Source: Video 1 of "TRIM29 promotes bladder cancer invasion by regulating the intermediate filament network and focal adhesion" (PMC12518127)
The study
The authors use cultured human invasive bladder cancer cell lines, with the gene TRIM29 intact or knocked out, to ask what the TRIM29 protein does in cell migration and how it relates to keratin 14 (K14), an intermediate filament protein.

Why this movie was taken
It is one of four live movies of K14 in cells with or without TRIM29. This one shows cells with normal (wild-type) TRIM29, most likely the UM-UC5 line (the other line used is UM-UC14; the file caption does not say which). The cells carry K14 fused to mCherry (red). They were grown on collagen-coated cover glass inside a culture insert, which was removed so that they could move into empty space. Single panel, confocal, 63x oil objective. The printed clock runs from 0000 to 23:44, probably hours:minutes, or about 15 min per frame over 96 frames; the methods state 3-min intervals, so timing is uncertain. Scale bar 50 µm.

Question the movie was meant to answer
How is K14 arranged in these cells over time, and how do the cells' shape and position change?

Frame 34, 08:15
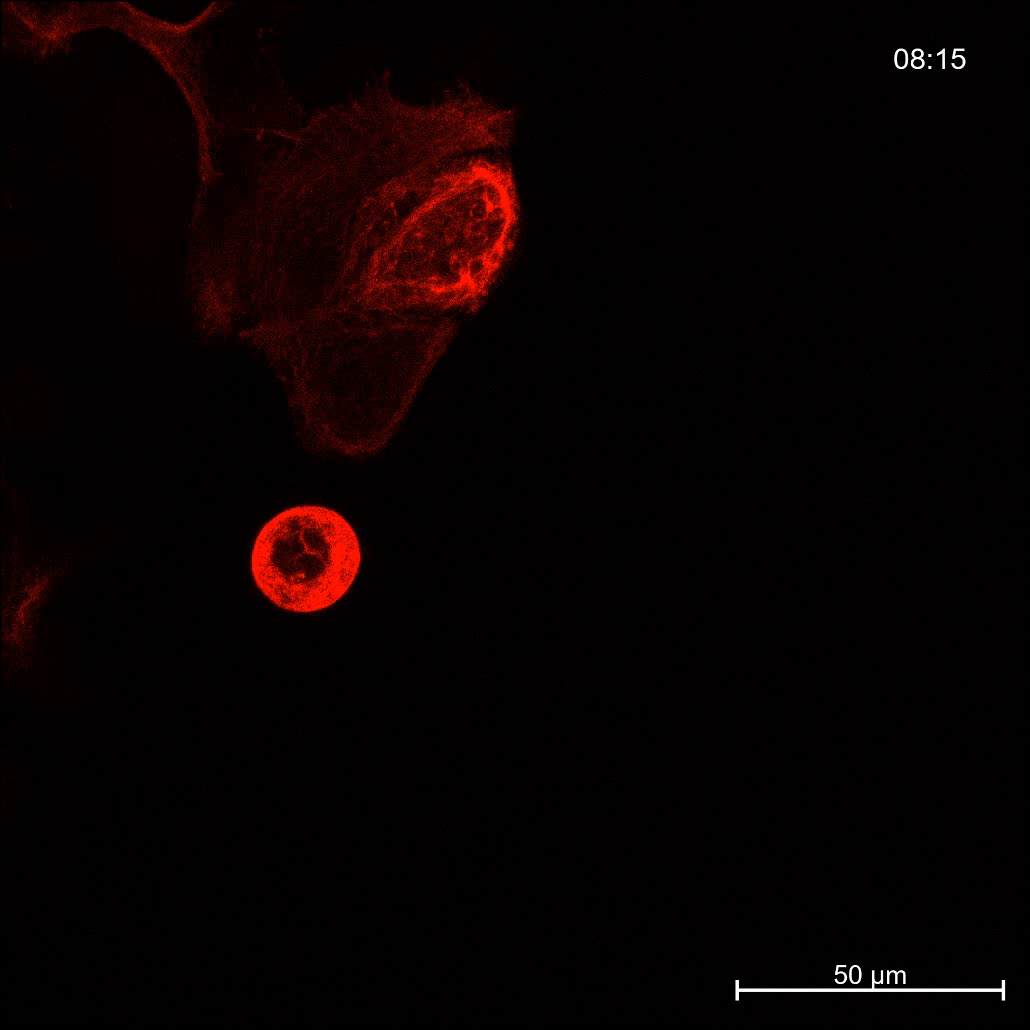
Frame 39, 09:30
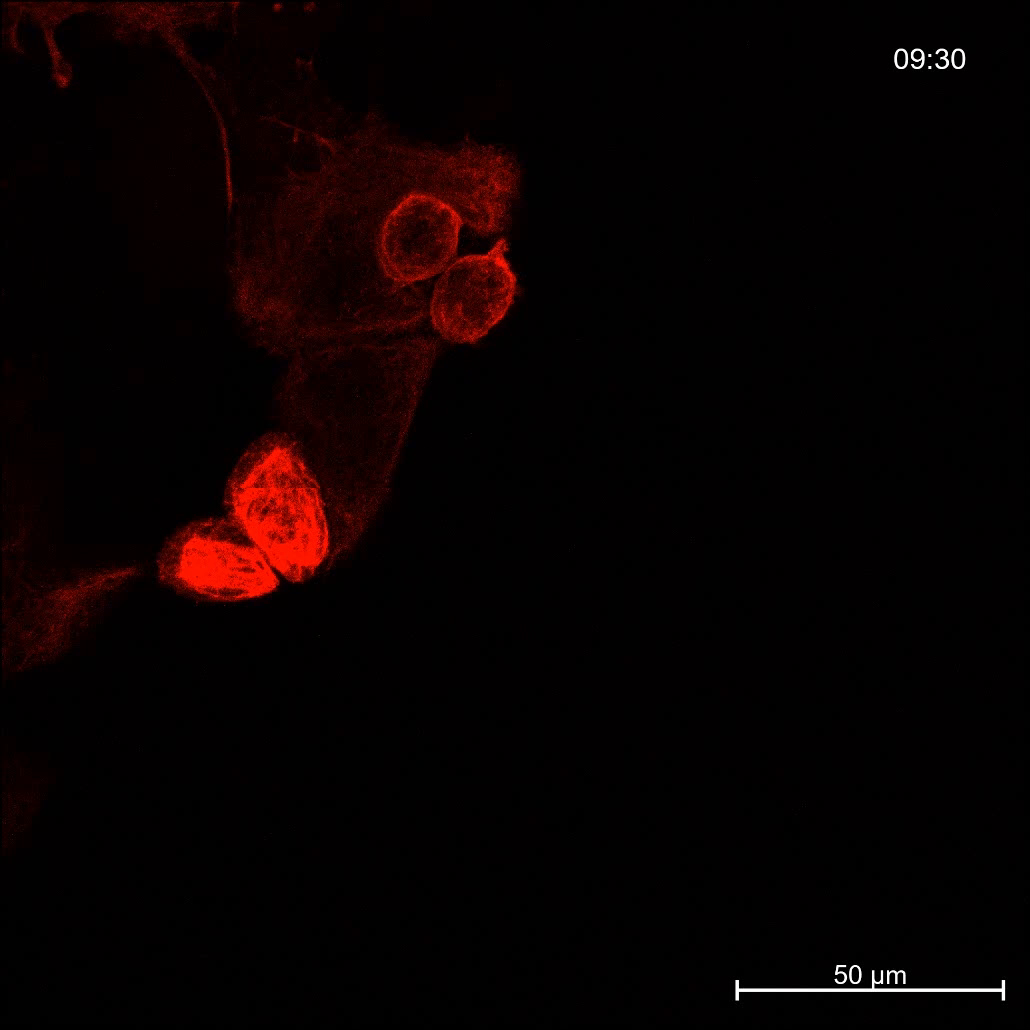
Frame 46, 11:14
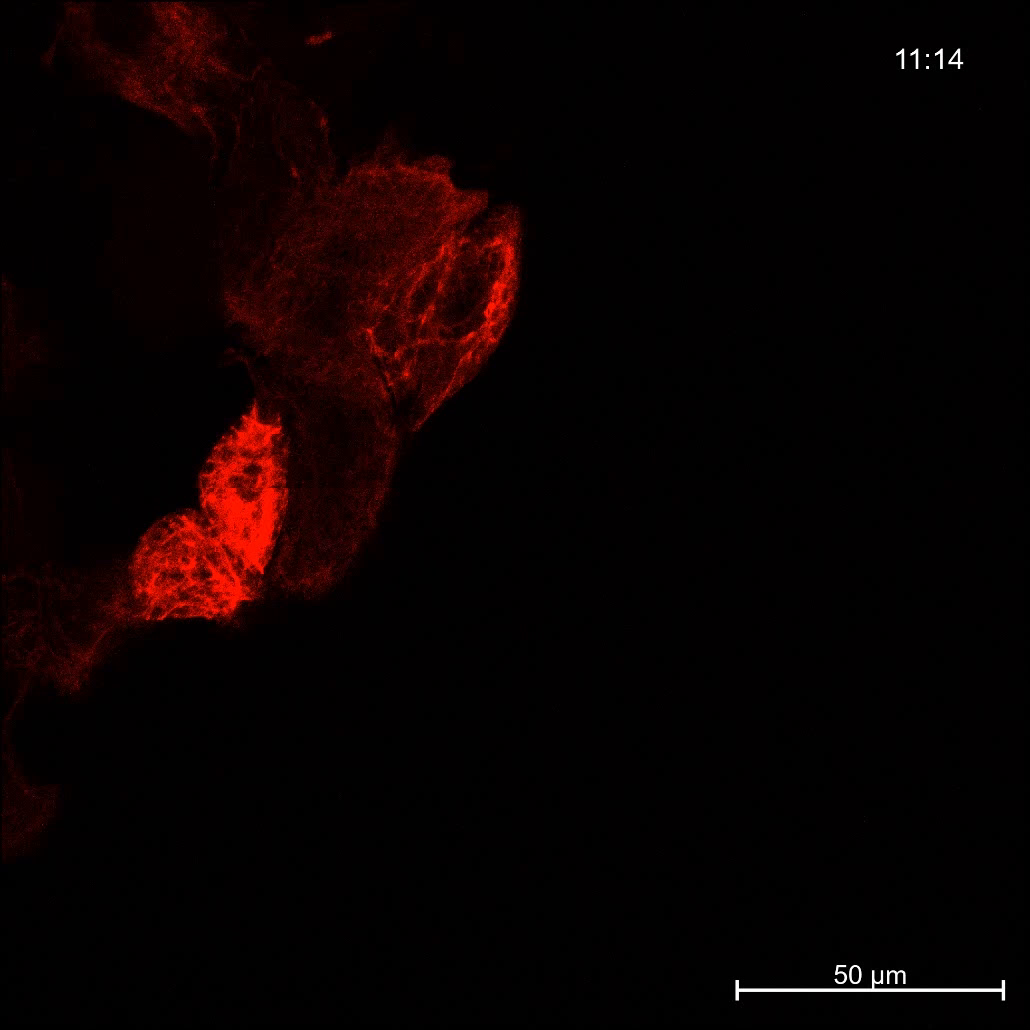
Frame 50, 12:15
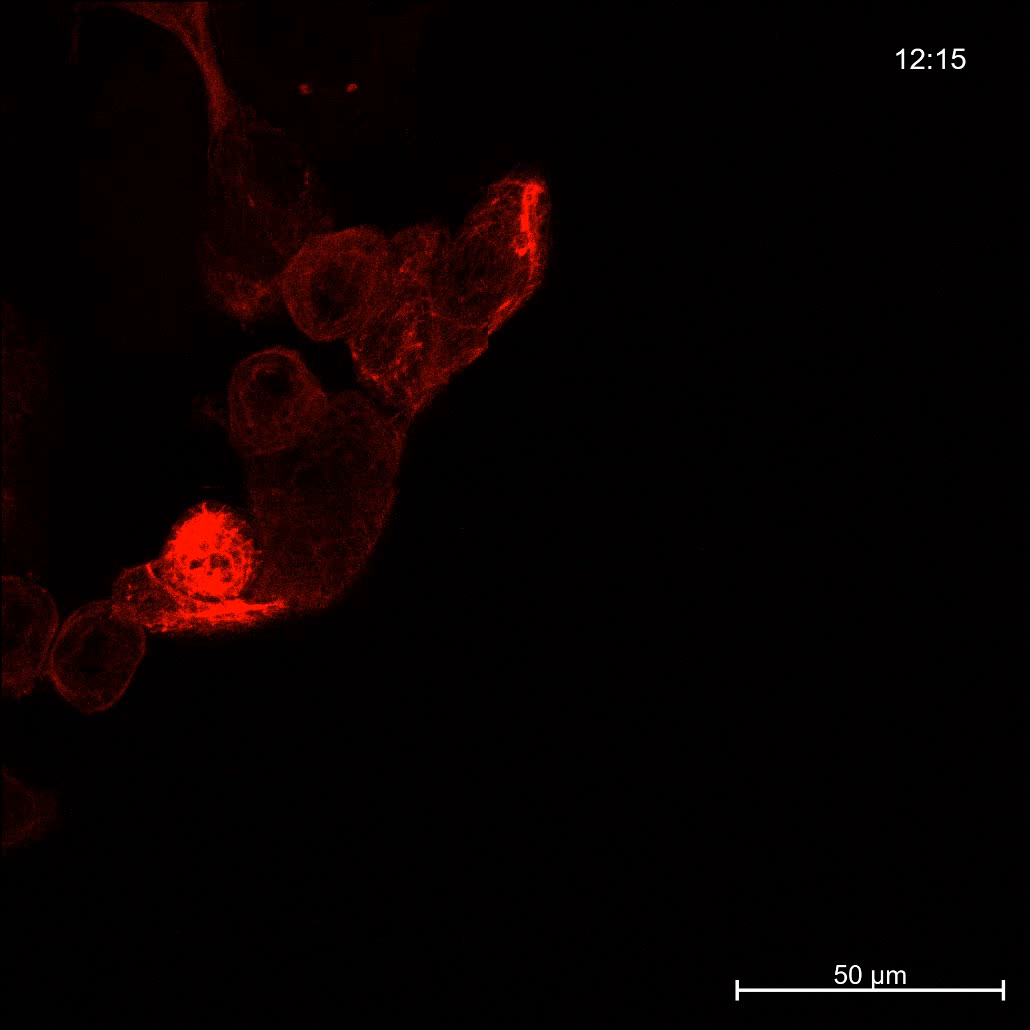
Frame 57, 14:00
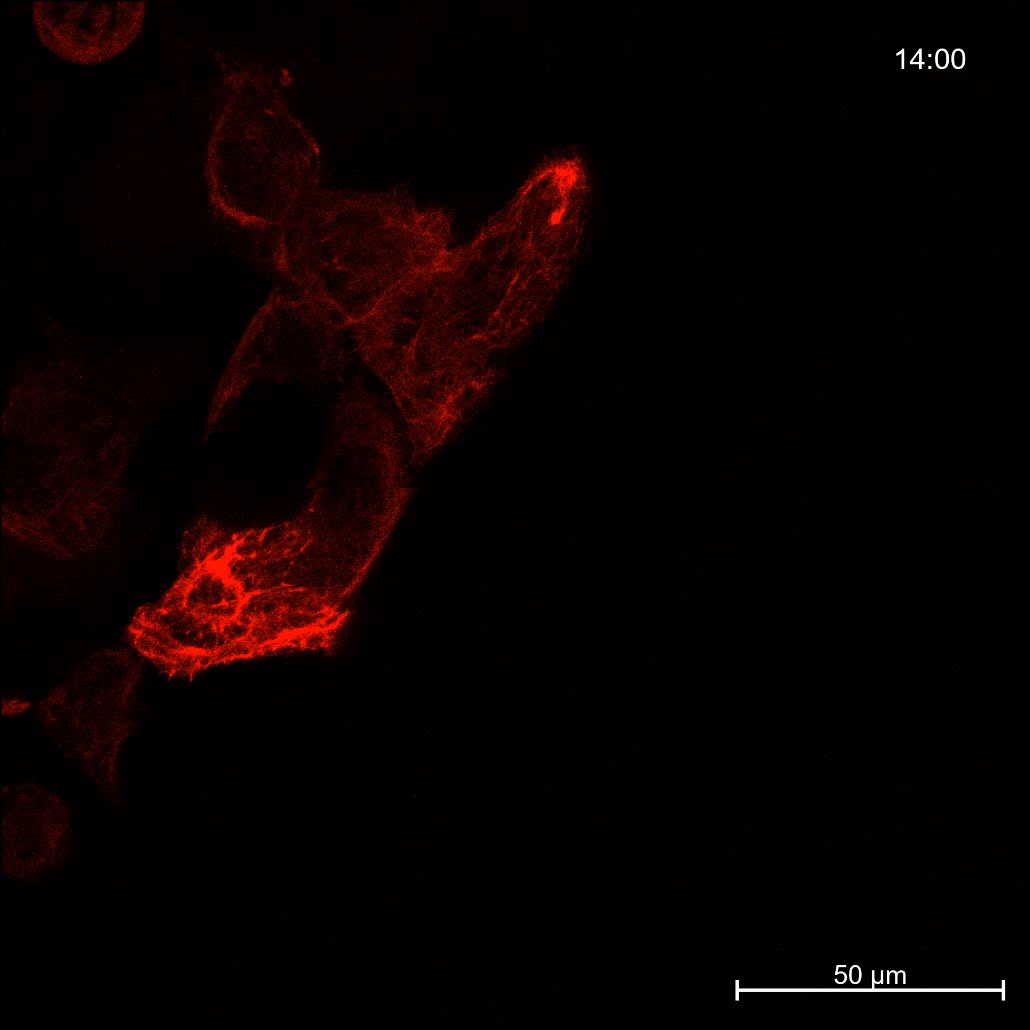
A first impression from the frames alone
Divisions cluster in one window, with none seen before or after. Seen: about eight labelled cells round and divide or probably divide between roughly 07:59 and 16:29, plus one probable unlabelled division at 14:00-14:44. No division is recorded in the first 7.5 h or the last 7 h, although more cells are in view late. The events also come in small groups (07:59 and 08:44; two cells at about 11:44; 14:00 and 14:29; 15:29 and about 15:59). Established: freeing space or stretching epithelia can push cells back into the cycle, including release of cells waiting in G2. Inference: removing the insert may have partly synchronised the edge cells. A wave of division could then account for much of the outward spread and repeated K14 remodelling that would otherwise be read as migration. The sample is small, and relatedness, chance or clock error could also explain it.

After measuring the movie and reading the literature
Eight cancer cell divisions fell within eight hours
In one 24-hour movie of a few bladder cancer cells at a sheet edge, all eight divisions seen in labelled cells completed between about hours 8.7 and 16.5, but 8 of the 9 divisions counted in three companion movies (a knockout and another cell line) fell outside those hours, and what caused the cluster is untested.

The decisive tests could not be run: no second wild-type UM-UC5 K14 movie, no no-insert control and no lineage record exist. The cause of the cluster is therefore untested. What follows concerns one field.

Seen: in Video 1 (UM-UC5, TRIM29 intact) eight labelled cells round up and divide, all eight between 08:44 and 16:29. Six show both daughters fully; two are cut by the image edge. A dark round shape at 14:00-15:00 may be an unlabelled mitosis. No division was found earlier or later, even with the faint background stretched. At least one dim labelled cell was not seen to divide. Fig. 2E prints this movie at 0, 12 and 24 h, so the clock is sound.

The late silence adds little. The sixteen daughters are at most 15 h old, and with assumed cycles of 18-24 h only 0.04-0.6 second divisions would be due. The early silence rests on about six founders.

The spacing of the eight divisions counts against plain chance: a 7.75-h spread has probability 0.003-0.01 for independent cells. If they were four sister pairs it is 0.07-0.09, and for two families of four 0.14-0.18. Kinship is inferred, not traced; related neuroblastoma cells do share cycle lengths (PMC7018508). The window was also chosen after looking. Ordinary cycling also needs a cycle near 24 h or less, which I could not check for UM-UC5.

In the three companion movies 1 of 9 counted divisions falls in the window. The UM-UC5 knockout divides at 01:44; UM-UC14 wild type at about 03:14, 06:30, 07:44, 08:30, 14:14 and 22:45; its knockout at about 05:30 and 06:00-06:15. This speaks against a pulse common to the four movies, but not against one confined to wild-type UM-UC5. The paper does not say how long after removal the clock starts.

Whether division feeds the spread is unresolved. The labelled front moved 4.1 um/h before any division, 2.5 during and 8.9 after, so division is not needed for advance. But labelled area grew 28, then 214, then 706 um2/h, so it hardly grew before divisions began. Cells entering from the left confound both.

The paper does not mention these divisions, though its 12-h panel shows two rounded cells. The nearest paper opened reports a controlled burst of division after wounding in fly epithelium (PMC11419669). My judgement: a real small-sample cluster, most likely ordinary cycling of possibly related cells (about 0.65).

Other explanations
1. Insert removal partly synchronises edge cells in this field: about 0.2; as a general effect across the four movies: below 0.05. For: a lag then a run of divisions, and the low independent-cell probability. Against: 8 of 9 divisions in the other movies fall outside the window, but these are a knockout and another line, not replicates. Untested: time from removal to clock zero is not given and there is no no-insert control.
2. Release from a G2 hold: below 0.03. Expected within about 1-2 h (established knowledge); the first division is 8.7 h after clock zero, though clock zero may not be removal.
3. Synchrony from trypsinising, plating or transfection: about 0.07, untestable here.
4. Clock error or splicing: below 0.02; Fig. 2E and legend give 24 h.
5. Missed late or unlabelled divisions (may coexist with any of the above): about 0.15. They would weaken the cluster.
6. Division drives the spread: untested, and the measurements disagree. Labelled front: 4.1 um/h in f1-31 before any division, 2.5 in the window, 8.9 after, so division is not needed for front advance. Labelled area: 28 um2/h before, 214 in the window, 706 after, so area hardly grew until division began, which fits a contribution from division. Both late values also include cells entering from the left, and the two causes were not separated. Rounding and K14 rearrangement in dividing cells are seen directly.

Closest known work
Nearest opened: PMC11419669. Wounding the Drosophila pupal wing gives a synchronised burst of divisions about 100 min later, starting some 5 cell diameters back, and not thought to drive closure. Same: divisions clustered in time near a new edge. Differs: many wounds and unwounded controls, living tissue, much earlier, away from the edge. What is left here is one small uncontrolled field of a bladder cancer line with a cluster at 8.7-16.5 h.
PMC6131553 (opened): starved HaCaT sheets given serum migrate first (peak 8-16 h), then divide from 25-30 h. Differs: serum-driven, no edge.
PMC13494834 (opened): confined epithelial monolayers released from stencils, followed for 24-48 h; cites Streichan et al. 2014 (PMC3992650, not opened). No 8-h pulse in the passages read.
PMC7018508 (opened): related neuroblastoma cells have correlated cycle lengths; supports the kinship reading.
PMC10530101 (abstract only): stretch promotes mitosis via Piezo1 and ERK.

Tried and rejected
Clock error: rejected by Fig. 2E and the legend. Late and early hidden divisions: searched with stretched background, none resolved. Dark discs at f57-61 and f64-69 as certain divisions: not accepted. Compact bright cell at f77 as a mitosis: rejected. Front advance confined to the division window: rejected, but area growth did start only with divisions. Independent-cell significance as proof of synchrony: not accepted alone, since relatedness and post-hoc choice of window inflate it. The >3 h rounding of M5 was noted as one slow mitosis, not pursued.

